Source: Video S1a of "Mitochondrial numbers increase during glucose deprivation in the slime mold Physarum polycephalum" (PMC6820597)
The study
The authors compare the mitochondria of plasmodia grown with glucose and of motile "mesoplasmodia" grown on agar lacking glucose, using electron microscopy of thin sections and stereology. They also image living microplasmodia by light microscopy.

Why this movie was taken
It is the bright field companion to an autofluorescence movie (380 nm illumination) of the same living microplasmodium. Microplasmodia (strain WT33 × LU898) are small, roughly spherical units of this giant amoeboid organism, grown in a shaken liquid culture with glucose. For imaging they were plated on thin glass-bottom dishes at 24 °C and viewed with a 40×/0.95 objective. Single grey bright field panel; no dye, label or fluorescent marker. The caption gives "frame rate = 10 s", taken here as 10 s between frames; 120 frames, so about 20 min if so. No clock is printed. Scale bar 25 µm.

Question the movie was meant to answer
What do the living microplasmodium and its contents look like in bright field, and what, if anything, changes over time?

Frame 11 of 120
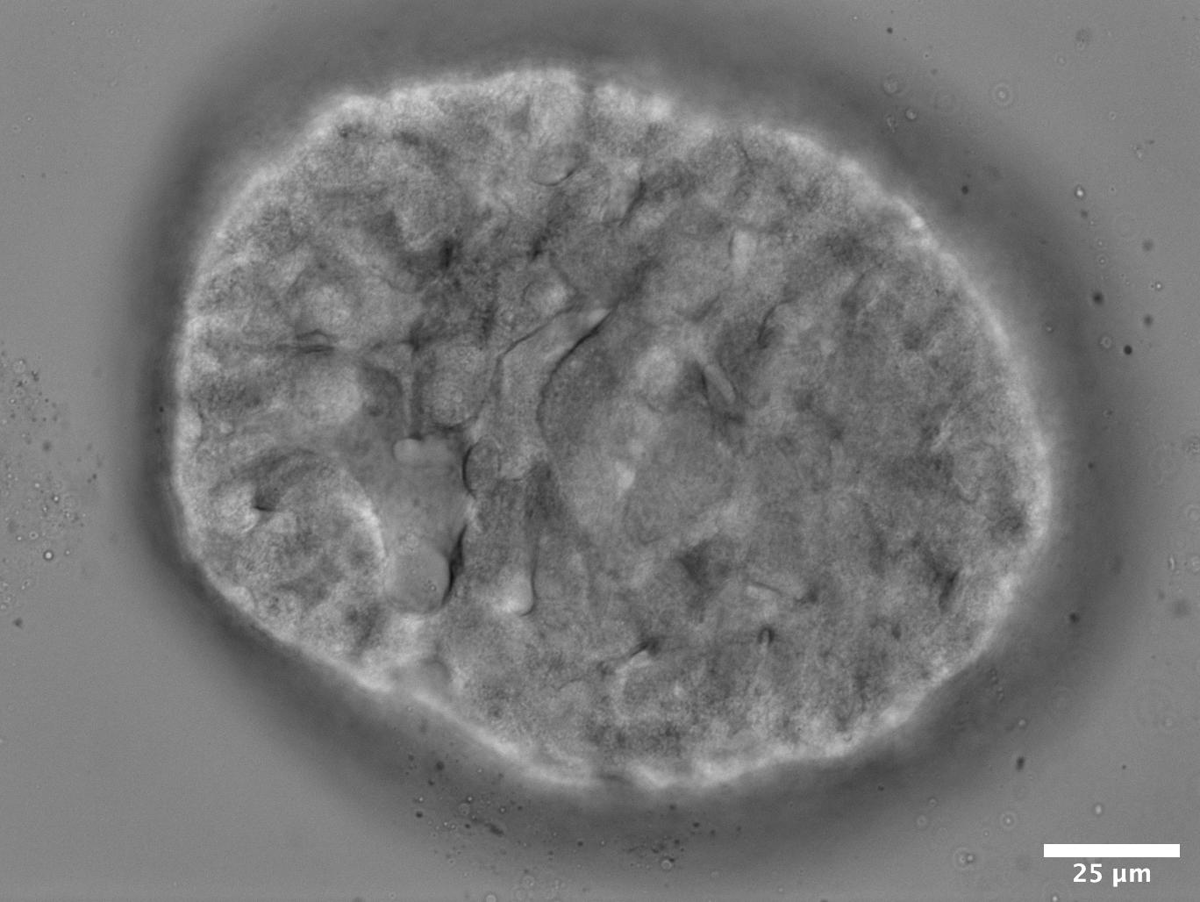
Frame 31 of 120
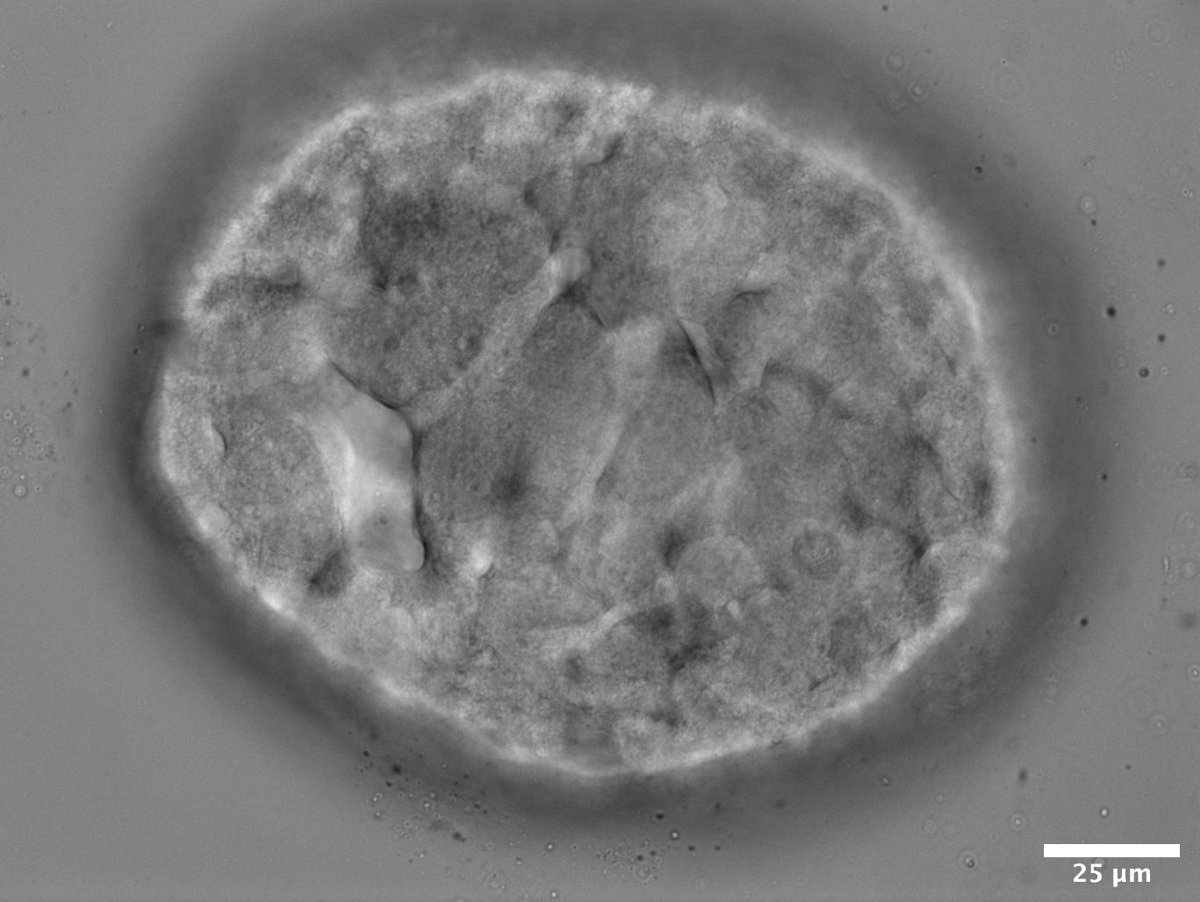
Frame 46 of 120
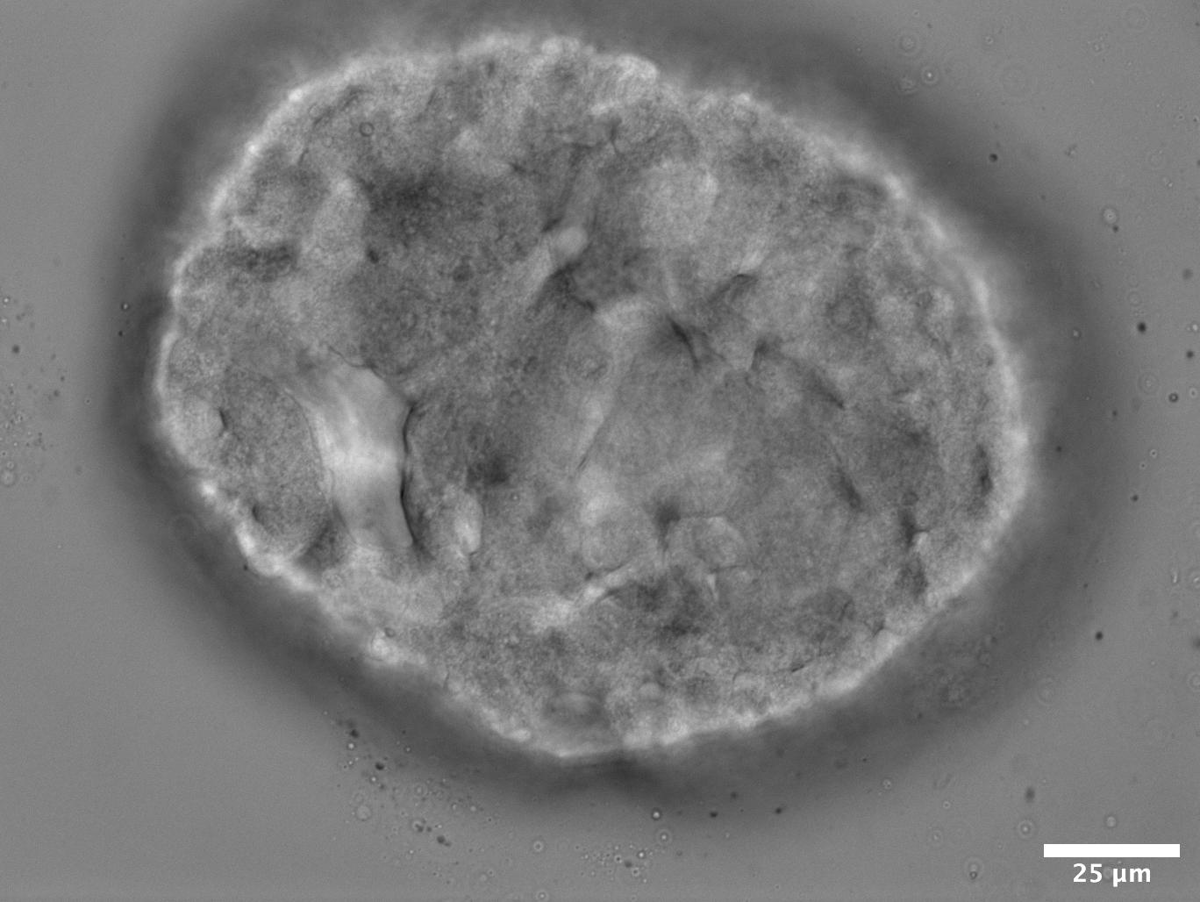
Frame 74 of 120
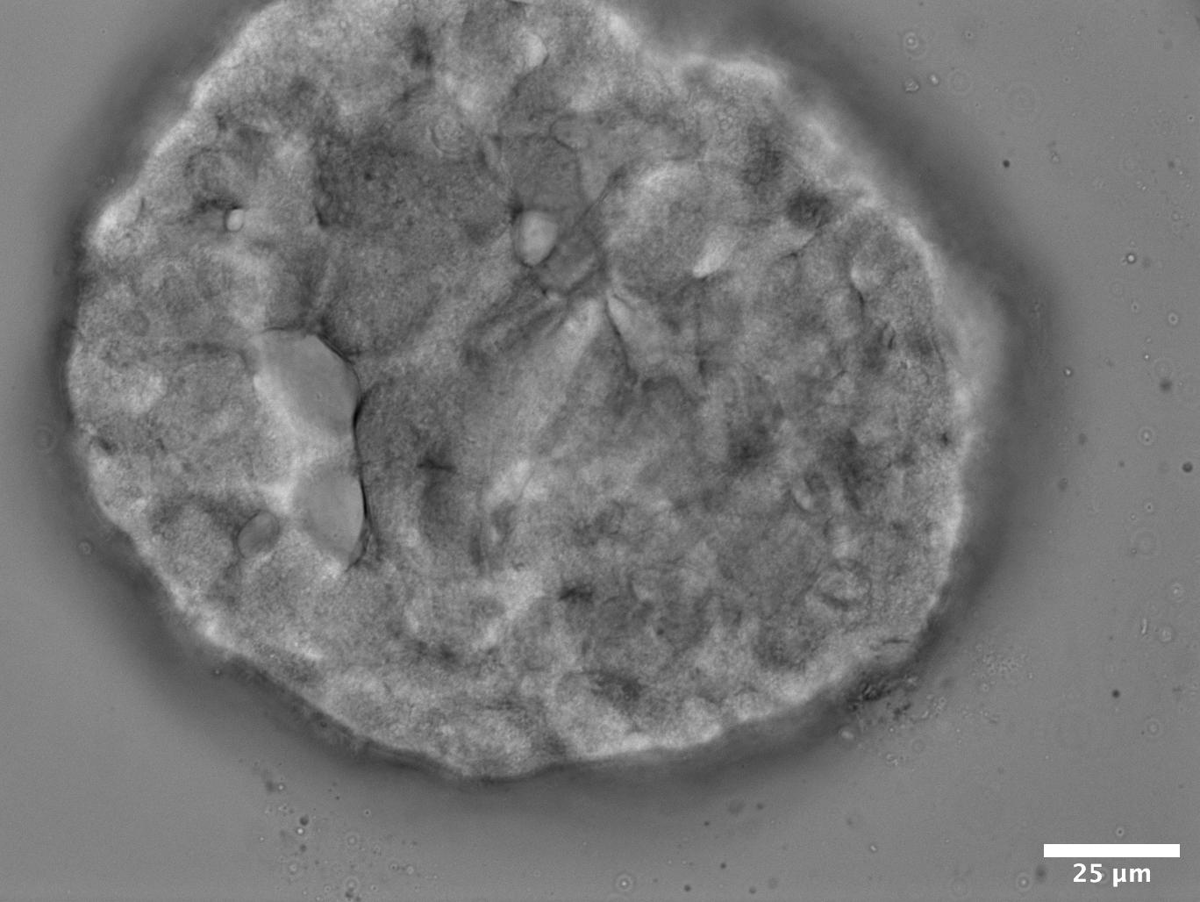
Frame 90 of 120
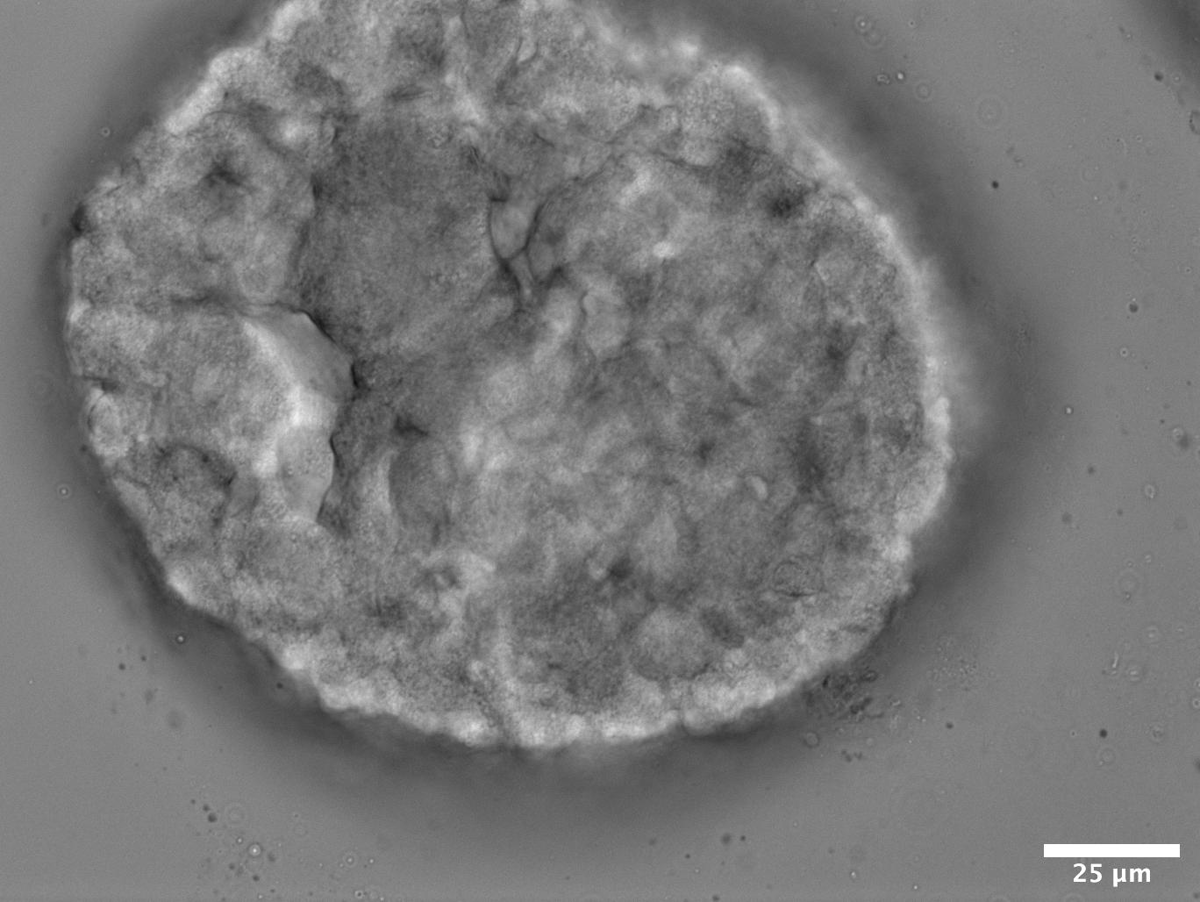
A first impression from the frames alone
Abrupt switch from antiphase rocking (~50 s) to in-phase breathing (~110 s) through one outsized relaxation. Seen: up to about frame 48 both flanks swing the same way with nearly constant width. By frame 52 the outline is much larger, and it then widens and narrows as a whole to the end. The kymograph also changes at about frame 49, from slow undulation to abrupt alternation. Inference: regional cortical oscillators that had been out of phase synchronise in one step, with the period roughly doubling, rather than drifting together gradually. The single large swelling that opens the new mode looks like a reset. The doubling may mean that two alternating contractions per cycle became one global contraction.

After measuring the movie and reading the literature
Slime mold cell abruptly changes its pulsing pattern
In the one slime mold cell filmed, side-to-side swaying about every 50 seconds gave way, within about one cycle, to slower swelling and shrinking of most of the visible outline about every 108 seconds; the cause was not tested.

What cannot be tested comes first. There is one cell and one switch. No second cell, unlit control, height or calcium record exists, so the cause is open.

A Physarum microplasmodium is a small blob of living cytoplasm whose contractile cortex squeezes its contents rhythmically. The first reader claimed that this one changes rhythm abruptly near frame 48. I traced its margin in all 120 frames. The change is real, but several details of the claim are not.

In frames 15-47 the right and left flanks move oppositely (r = -0.89 without detrending). The body sways by about 10 µm at nearly constant width, every 48-50 s. Over frames 48-51 the outline widens by about 10%, and area then peaks about every 108 s, seven times to the end. The range of width per ten frames jumps from 25-34 px to 68-98 px, and the swaying shrinks. An independent trace of the autofluorescence movie agrees, but it is the same cell.

It is unlikely to be stage or focus. Debris on the two sides moves outward at the first swelling, although with low match scores; before the switch, left debris follows the cell and bottom debris does not. Sharpness comes and goes with each swelling.

Four points go against the wording. The opening swelling is not outsized; the next is larger (1.24 vs 1.27 times baseline), so there is no sign of a reset. The swaying is a partly travelling wave along the margin, with a quiet point at upper right. The later motion is only loosely synchronous: step correlations are 0.43, 0.02, 0.21 and 0.73 in successive parts. Frames 1-14 are neither clearly rocking nor of constant area. Nor is period doubling shown: the ratio is about 2.2, with no significant slow component beforehand (p = 0.14).

The best reading is a change of contraction mode, trigger unknown. Settling on glass and the 380 nm light are both possible; a brightness step at frame 41 precedes the switch, but one at 26 had no effect.

The source paper mentions oscillation and flow but gives no such analysis in the passages read; Fig. 5 shows stills. Marginal waves in microplasmodia and a 1.2 vs 2.4 min rear-front difference in mesoplasmodia are known, as are several droplet patterns. A 2008 paper on pattern transitions could not be opened. This is a new case of a known kind; what is left as new is the succession in time, in 1 of 1 cell.

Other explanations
1. Near-UV light as trigger (about 20%). The cell was imaged at 380 nm. A reference title reports creation and annihilation of rotating waves by a light pulse in droplets (reference list; not opened). S1b brightness steps at 5, 26, 41, 53. After the step at 41, flank step correlation weakens from -0.87 to -0.37, but that window includes the switch itself. After the step at 26 nothing changes (-0.93 to -0.87), and no step falls at 48. Whether the steps are lamp, exposure or display is unknown. Not excluded.

2. Adhesion or settling on glass as trigger (about 35%, inference). For: outline up to 27% larger. Against: troughs return to 1.03-1.11 of the earlier area and the cell ends small. Not steady spreading; adhesion was not measured.

3. Stage, focus or interval artefact (under 5%). Against: non-rigid debris motion, reversible sharpness, change of flank relation as well as period. No printed clock, so absolute periods rest on the caption.

4. Gradual change (about 10%). Windowed flank correlation eases from -0.95 to about -0.8 over windows starting at frames 25-40 before flipping. Width range per 10 frames stays 25-34 px through frame 40, so the amplitude change is abrupt.

5. True period doubling (about 10%). Ratio about 2.2 on few cycles; no significant slow component before (p = 0.14), though the pre-switch record is too short to rule it out.

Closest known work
Nearest opened: PMC6478327 (opened by keyword). It cites its authors' earlier report of lateral and standing waves along the microplasmodium membrane (Bernitt 2010, not opened), and reports in mesoplasmodia rear 1.20 min vs front 2.40 min, whole-area period 0.62 min. Same: marginal waves and a near 2:1 ratio. Left as new: the two periods follow each other in time in one microplasmodium, instead of coexisting in space.

PMC4057197 (opened by keyword): droplet model; same pattern types and order of frequencies; no timed switch with a twofold period change in the passages read.

PMC8782570 (opened by keyword): large networks switch dominant contraction modes through many-mode states. Same: mode switching. Differs: scale and geometry.

PMC6688797 (opened by keyword): one-dimensional microplasmodium model with peristaltic and amphistaltic types and switching polarity; no such period change found.

Takagi and Ueda 2008 (Physica D 237:420; NOT opened, reference only): 'Emergence and transitions of dynamic patterns of thickness oscillation'. It may contain the same switch. PMC4424688 was unavailable.

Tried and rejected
Texture-threshold segmentation left holes and was replaced by dynamic-programming edge tracing. Simple shift estimates of the substrate were unreliable; two scripts failed or gave no output; masked correlation worked with moderate scores. S1b edge detection on one line failed, correlation 0.16 and -0.04; half-level area and radial tracing worked. S1b brightness as height proxy rejected. A variance change-point on detrended width gave frame 42, biased early by the detrending filter; on undetrended steps it gave 46-48. A full rotating wave was rejected: winding 0. Perfect in-phase motion was rejected: step correlations 0.02-0.73.

